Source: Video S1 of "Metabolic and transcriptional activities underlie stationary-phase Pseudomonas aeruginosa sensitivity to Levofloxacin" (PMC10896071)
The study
The authors treat non-growing, carbon-depleted cultures of P. aeruginosa with levofloxacin, a fluoroquinolone that inhibits DNA topoisomerases, and use survival assays, time-lapse microscopy and metabolic assays to study how the cells respond.

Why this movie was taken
It follows individual wild-type PAO1 cells during treatment (first biological replicate). Cells were grown 16 h to stationary phase with SytoxBlue (to mark cells already dead before treatment; that channel is not described as part of the merged view), diluted in PBS and seeded on a 1.5% agarose pad made from their own cell-free spent medium plus 5 µg/mL levofloxacin (about 15× MIC) and propidium iodide. One field is shown: phase contrast in grey, propidium iodide in red, which the authors use to mark non-viable cells. Imaging began about 30 min after seeding, at 37 °C, 63× objective, one frame every 10 min for 24 h (145 frames; printed clock 00:00 to 24:00, hours:minutes). Scale bar 20 µm.

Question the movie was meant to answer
What happens to the shape, integrity and propidium iodide staining of individual stationary-phase cells during levofloxacin exposure, and when?

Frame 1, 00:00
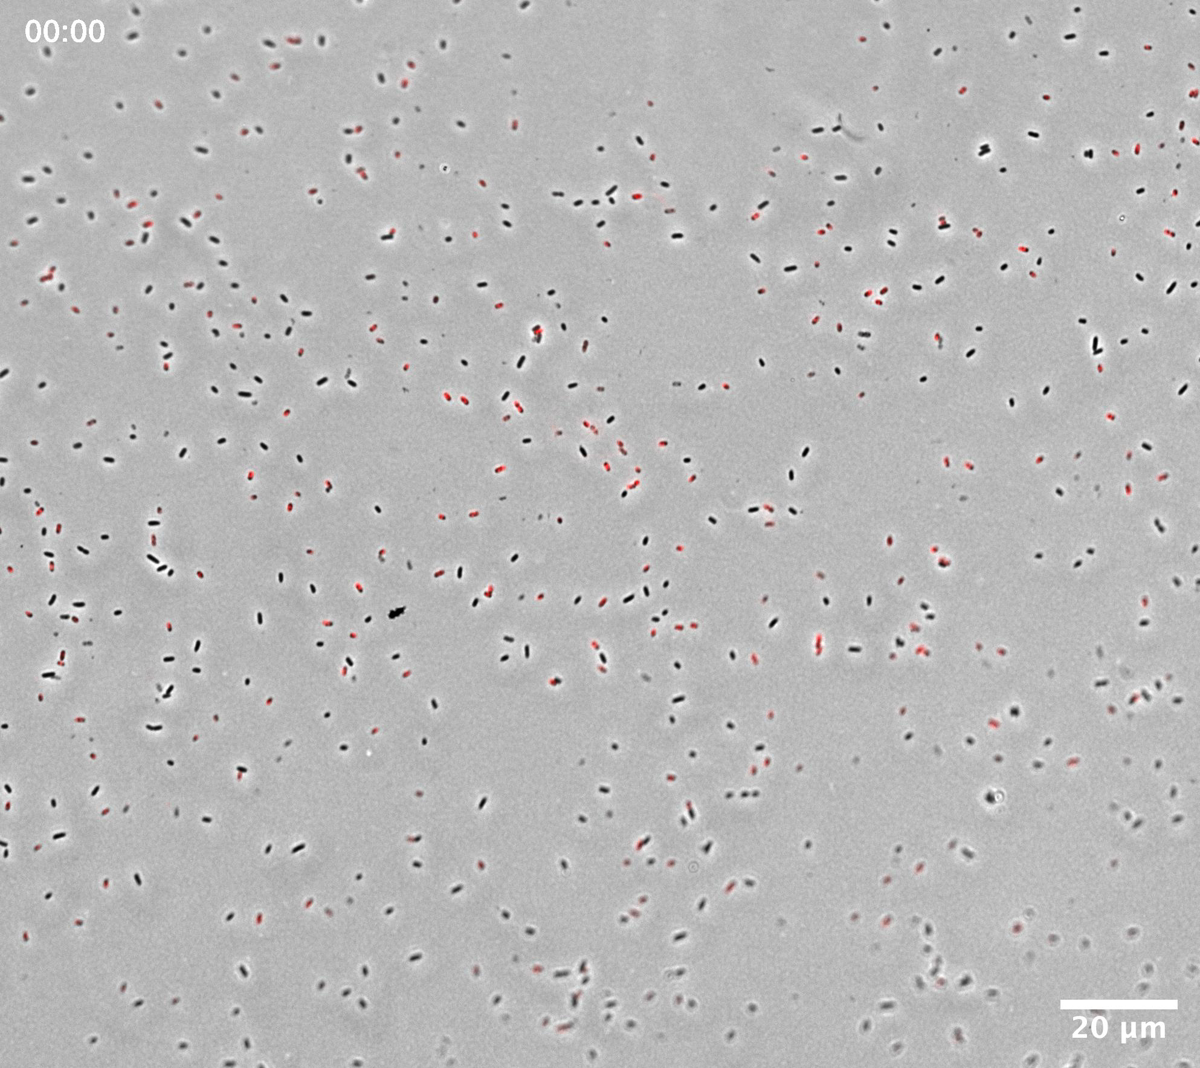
These are wild-type *Pseudomonas aeruginosa*, Gram-negative rods held in shape by a peptidoglycan wall between two membranes. With their carbon used up they have stopped growing, and reductive division has left most of them short, roughly 1-2 µm long. They are not inert: a starved cell must still spend energy to maintain its membrane potential, turgor and DNA. Levofloxacin traps gyrase and topoisomerase IV on cleaved DNA. In growing bacteria, collisions with replication and transcription machinery turn these complexes into lethal breaks and induce the SOS response. With little replication under way and no fresh nutrients in the spent-medium pad, the experiment asks whether and how that damage reaches the cell envelope.

About 30 minutes into exposure, most cells are compact, phase-dark rods that exclude propidium iodide, so their envelopes are intact and their cytoplasm dense; this does not show that they can regrow. A substantial minority, perhaps a third, already admit the dye to their nucleic acids, and many of these look paler, suggesting lost cytoplasmic content. They probably include cells that died during starvation or handling, but without the SytoxBlue channel early drug deaths cannot be separated. I see no clear filaments or widespread rounding. Paler, blurred cells toward the lower right are partly out of focus, not necessarily emptied.

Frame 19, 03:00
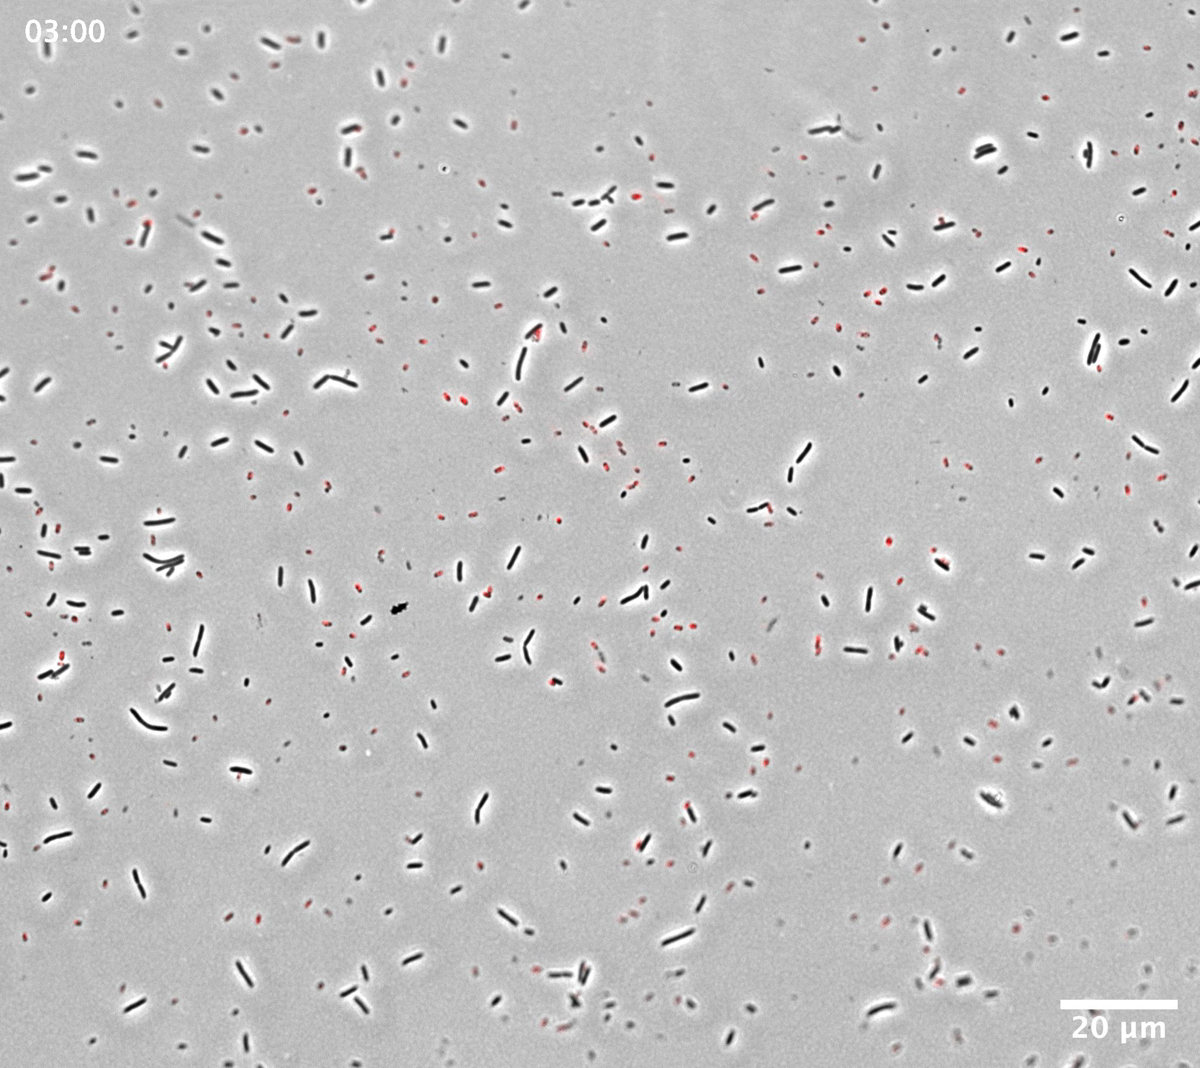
Many dye-excluding cells have restarted lengthwise growth despite levofloxacin, so the earlier picture of simply non-growing cells needs amending. Elongation is slight by 00:30-01:00, clear by 01:30 and still continuing; the longest cells grow from about 2-3 µm to roughly 7 µm. They keep a near-constant width and a dense cytoplasm, which points to rod-wall synthesis rather than osmotic swelling. Carbon and energy probably come from reserves, leftover metabolites or dead neighbours. SOS induction, whose inhibitor SulA blocks FtsZ rings in other bacteria, may help to keep division rare, but it cannot be the whole cause: in the same study's films of PAO1 lacking RecA, cells on the drug still become filaments. Blocked chromosome replication or segregation could restrain division without SOS. Many cells, including those already dye-positive, barely lengthen.

The first envelopes now fail: in the left-central group, a dense rod gives way to granular remains between 02:00 and 02:10, and a few other cells have paled by 03:00. That lysed rod shows no obvious propidium iodide, perhaps because its nucleic acids dispersed, so dye counts may miss some deaths.

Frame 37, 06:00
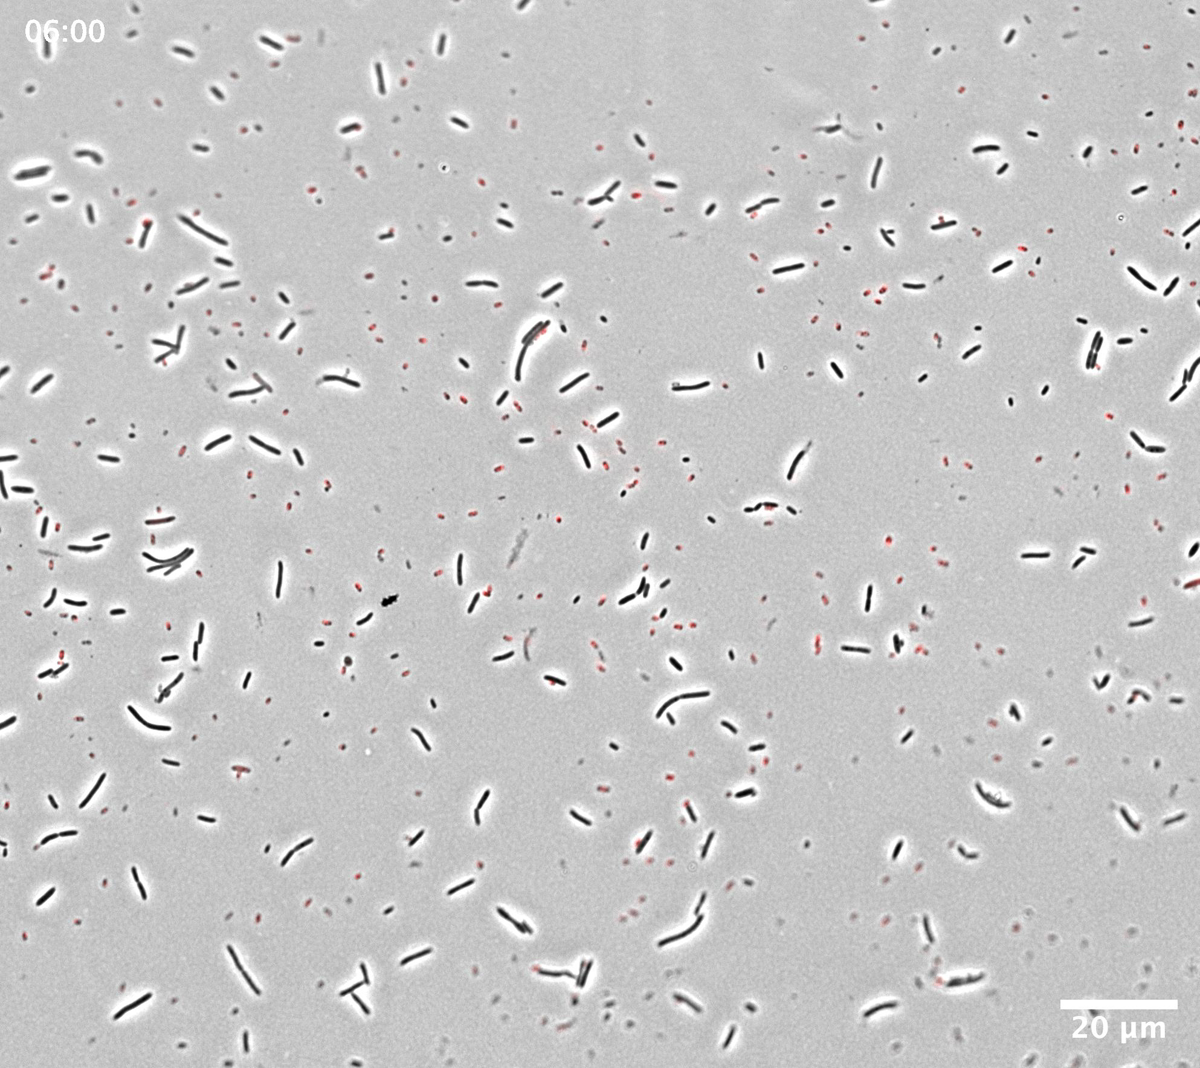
Growth and envelope failure now run side by side. Many dye-excluding rods keep lengthening, some to 9-10 µm, while others, long and short, burst one at a time throughout the interval.

One death route becomes clear: a rod in the left-central area is intact at 03:50, a dark sphere at 04:00 and a pale remnant by 04:10. Losing rod shape before losing contents suggests the peptidoglycan gave way first, with turgor rounding the cell until its membranes tore. Rounding need not mean an immediate burst: a short rod nearby becomes a sphere at 04:50 and is still dense at 06:00. In *P. aeruginosa* biofilms, the SOS-induced pyocin-cluster endolysin Lys drives such explosive lysis, which is lost without RecA (PMC4834629). In this study's RecA-deficient films almost no cell is lost abruptly in the first 12 hours, so a RecA-dependent lysin is a good candidate here, though this movie does not report it.

Other cells fade without a captured sphere: a long central rod goes from dense to granular between 05:50 and 06:00. Burst cells stain faintly or not at all, supporting DNA dispersal, whereas a rod in the lower left keeps its outline and stains by 05:00, suggesting leakage without wall collapse. Many short cells remain dense and unchanged.

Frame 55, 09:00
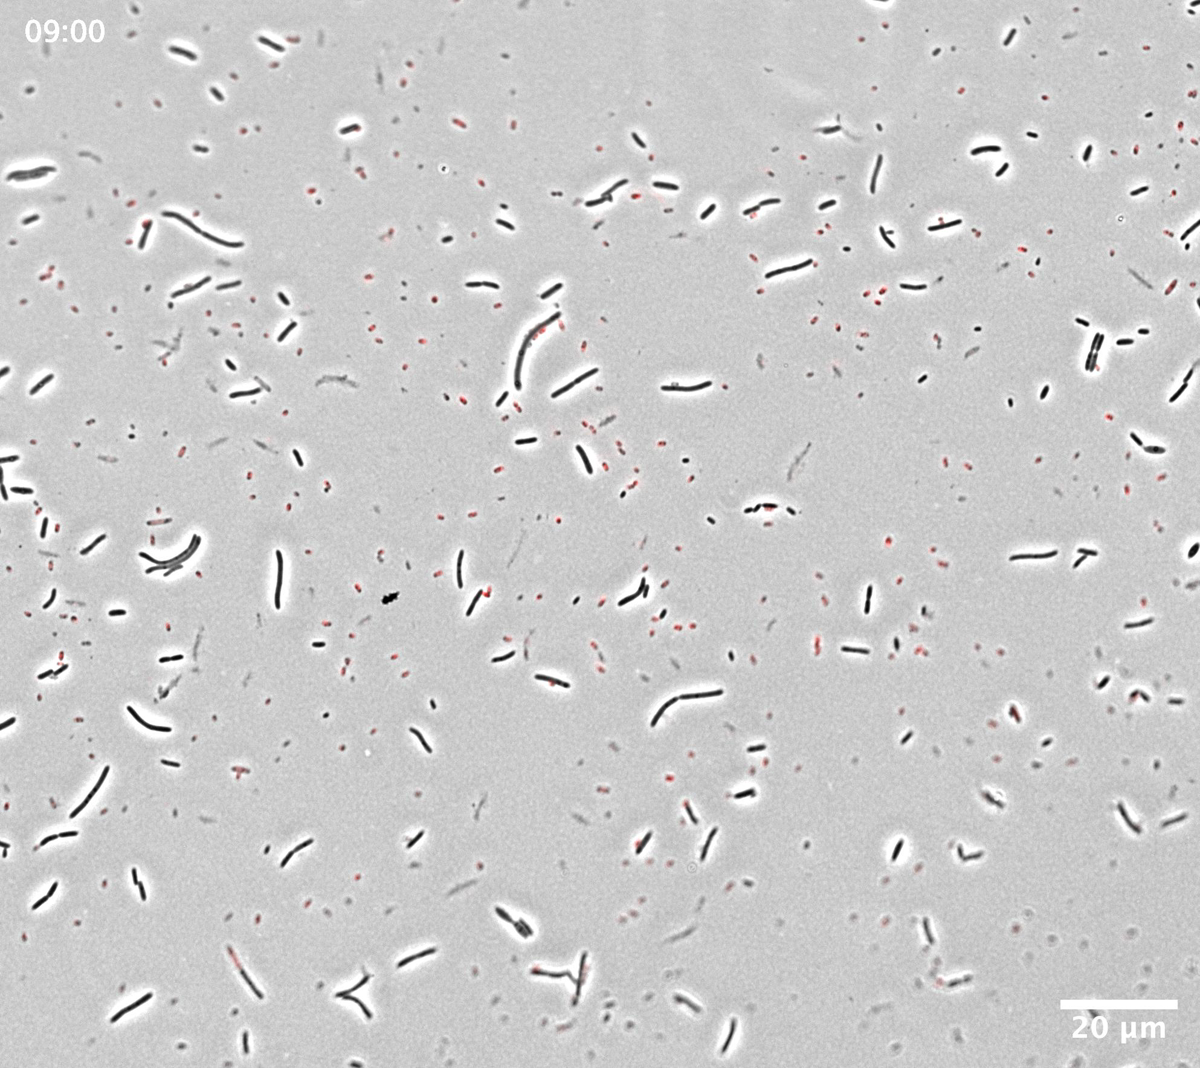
The population is splitting further: survivors keep building wall while lysis runs at its fastest so far. Of the cells that began dense and unstained, about a tenth lose their contents in these three hours. The longest rod, at upper left, lengthens from about 9 to nearly 15 µm, and several others from about 5 to 8-9 µm, so reserves or recycled nutrients still support synthesis after nine hours, although the typical cell now adds little.

Lysis is asynchronous and abrupt: different rods go from dense to ghost by 06:30, 08:00 or 08:30. Two more spheres at 07:00 and another at 07:30 precede remnants or disappearance, strengthening the wall-failure reading. The cell that rounded at 04:50 behaves differently: it stays a sphere until 08:20 while slowly gaining propidium iodide, then shrinks to a small stained body. A wall-damaged cell can therefore survive bursting for hours, probably because its turgor is low, and die by leakage. Rods of about 3 µm lyse too, so extreme elongation is not required. Their ghosts remain largely unstained.

A second route is clearer: a roughly 10 µm rod at lower left admits propidium iodide along its upper half by 08:10, while the other half stays dark at 09:00. Probably a completed septum separates the two compartments, suggesting division is not blocked in every elongated cell. Many of the shortest cells still change little.

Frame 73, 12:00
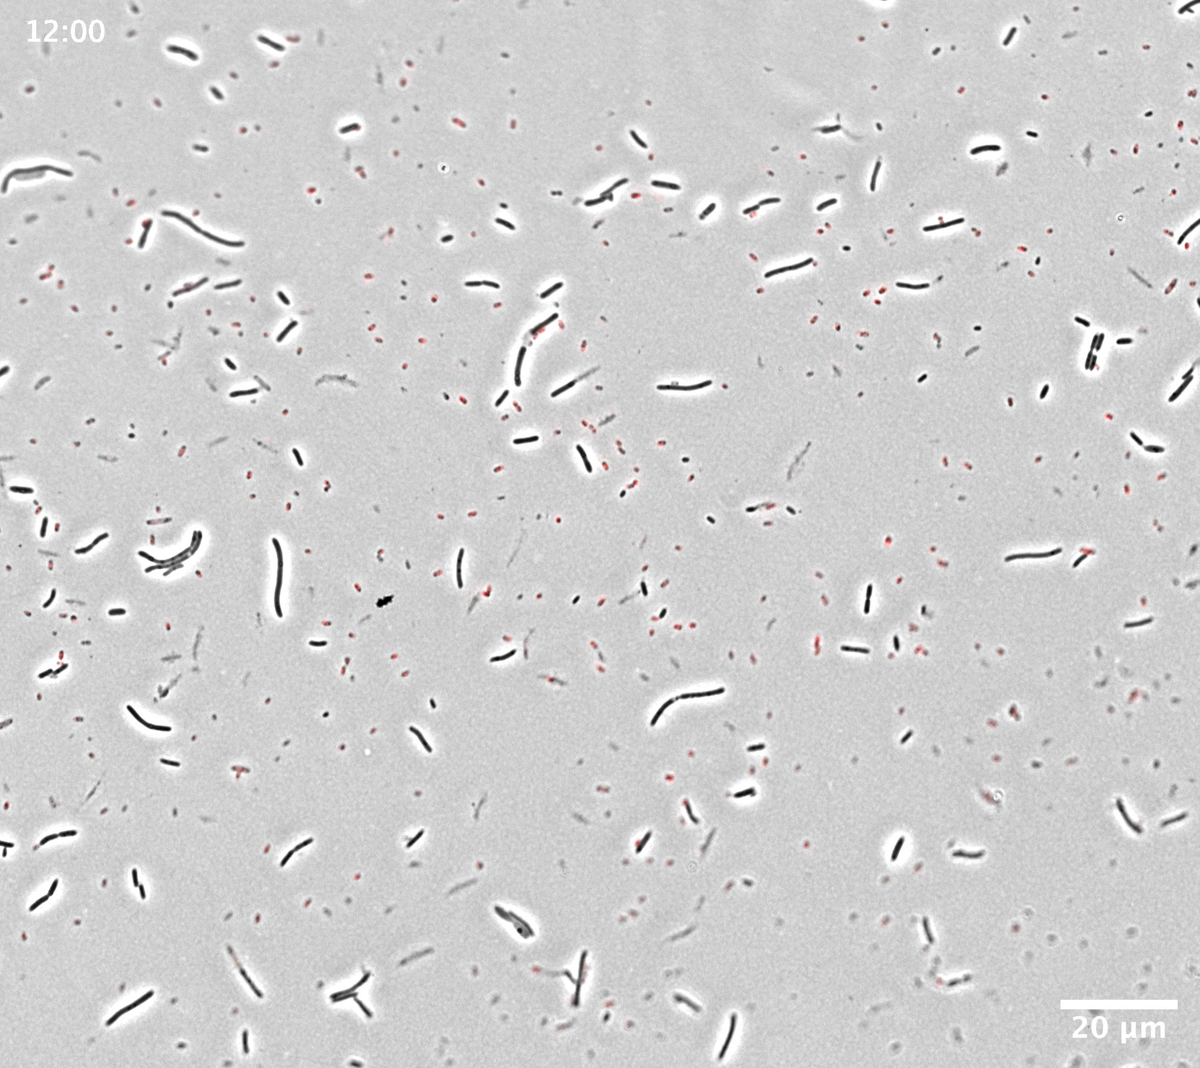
Growth has largely ended, with the typical survivor no longer lengthening, and lysis continues cell by cell but more slowly than in the previous three hours. The longest upper-left filament stays near 15 µm, whereas the vertical rod at left-centre still grows from about 10 to 13-14 µm. Wall synthesis is therefore becoming confined to a few cells, perhaps because reserves or biosynthetic capacity differ.

A lower-left rod is a largely unstained ghost by 09:30, and other rods empty by 10:30, 11:00 and 12:00. At upper right one rod is a sphere at 09:50 and a pale, rod-aligned remnant by 10:00, and a neighbour repeats this ten minutes later, again placing wall failure before content loss.

Death is also compartmental. One end of a central rod, constricted at its middle for hours, empties while the other stays dense, and the half-stained lower-left rod still has one dense half. Both support a sealed septum, and lysis that acts within each compartment.

The long curved structure beside it does something else. Soon after 10:40 a pale gap opens at mid-length while the outline holds, and the two ends look darker than the filament did before. Most of the density is retained, so the cytoplasm has probably drawn back from the middle, although loss of a short middle compartment remains possible.

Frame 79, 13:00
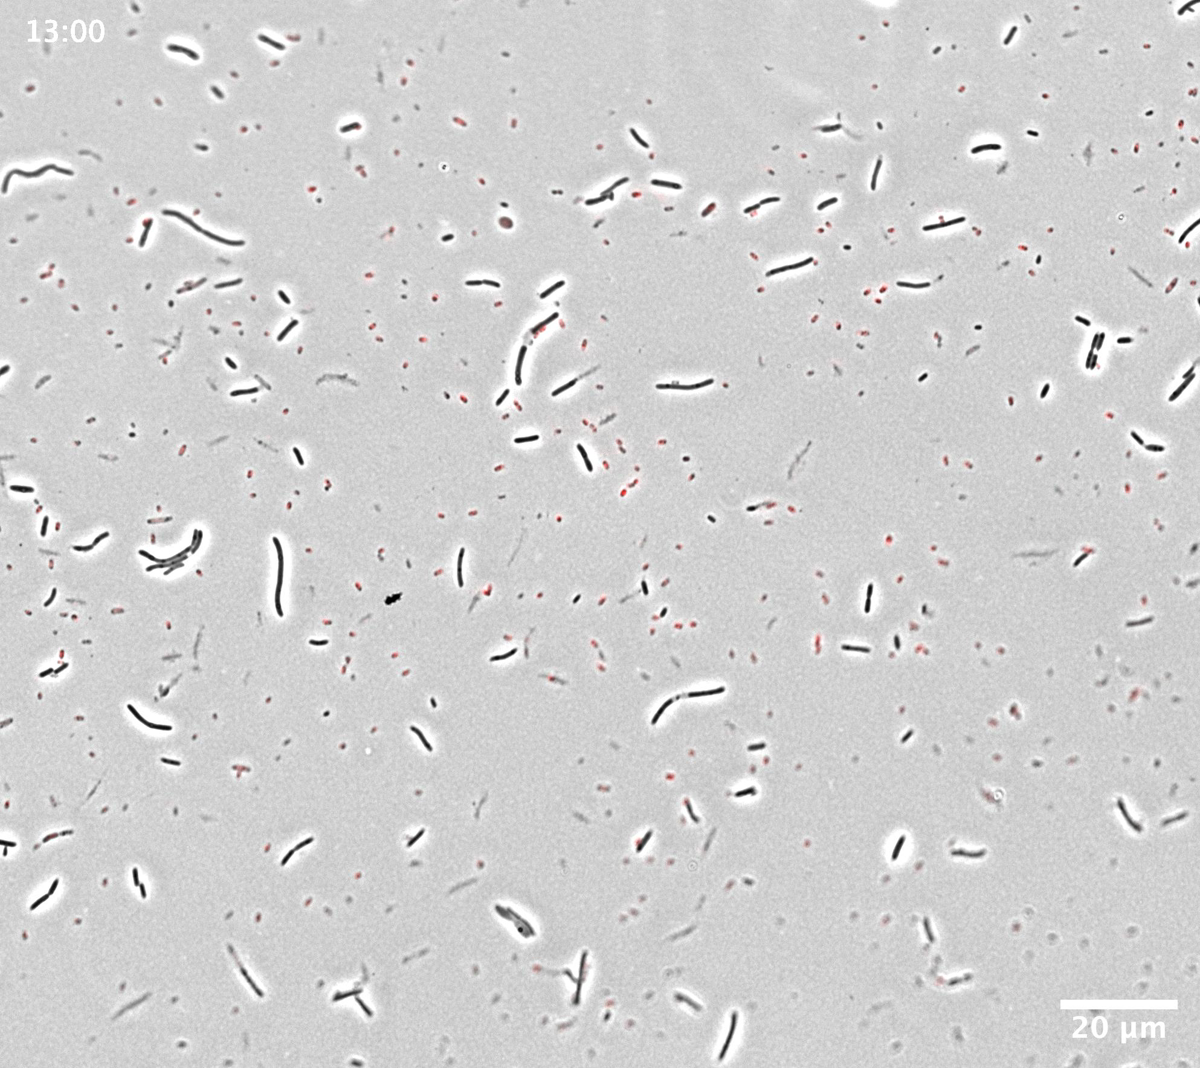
Envelope failure continues while growth has nearly stopped: over this hour even the tall left-centre rod holds at about 13 µm. At right-centre, a rod nearly 10 µm long is intact at 12:40, one broad sphere at 12:50 and a pale elongated remnant at 13:00. A long rod thus loses its shape and then its contents within about 20 minutes, as expected if the wall fails before the membranes. The remnant again lies along the old rod, so part of the wall probably survives; a breached or softened sacculus fits better than complete digestion.

Propidium iodide entry can be brief. A short rod at left pales and widens by 12:10, stains strongly at 12:20 and is already smaller and fainter at 12:30. Its nucleic acids probably leak or degrade, though bleaching could contribute, so faint ghosts may have stained between frames. A short rod above centre is a stained sphere at 13:00, showing that rounding and permeabilisation can coincide, so the two death routes are less separate than I suggested.

The long curved rod at lower centre now shows a pale gap mid-length inside a continuous outline, with dense material on either side. This resembles the central chain, and suggests the cytoplasm has pulled back from mid-cell rather than that the cell has separated.

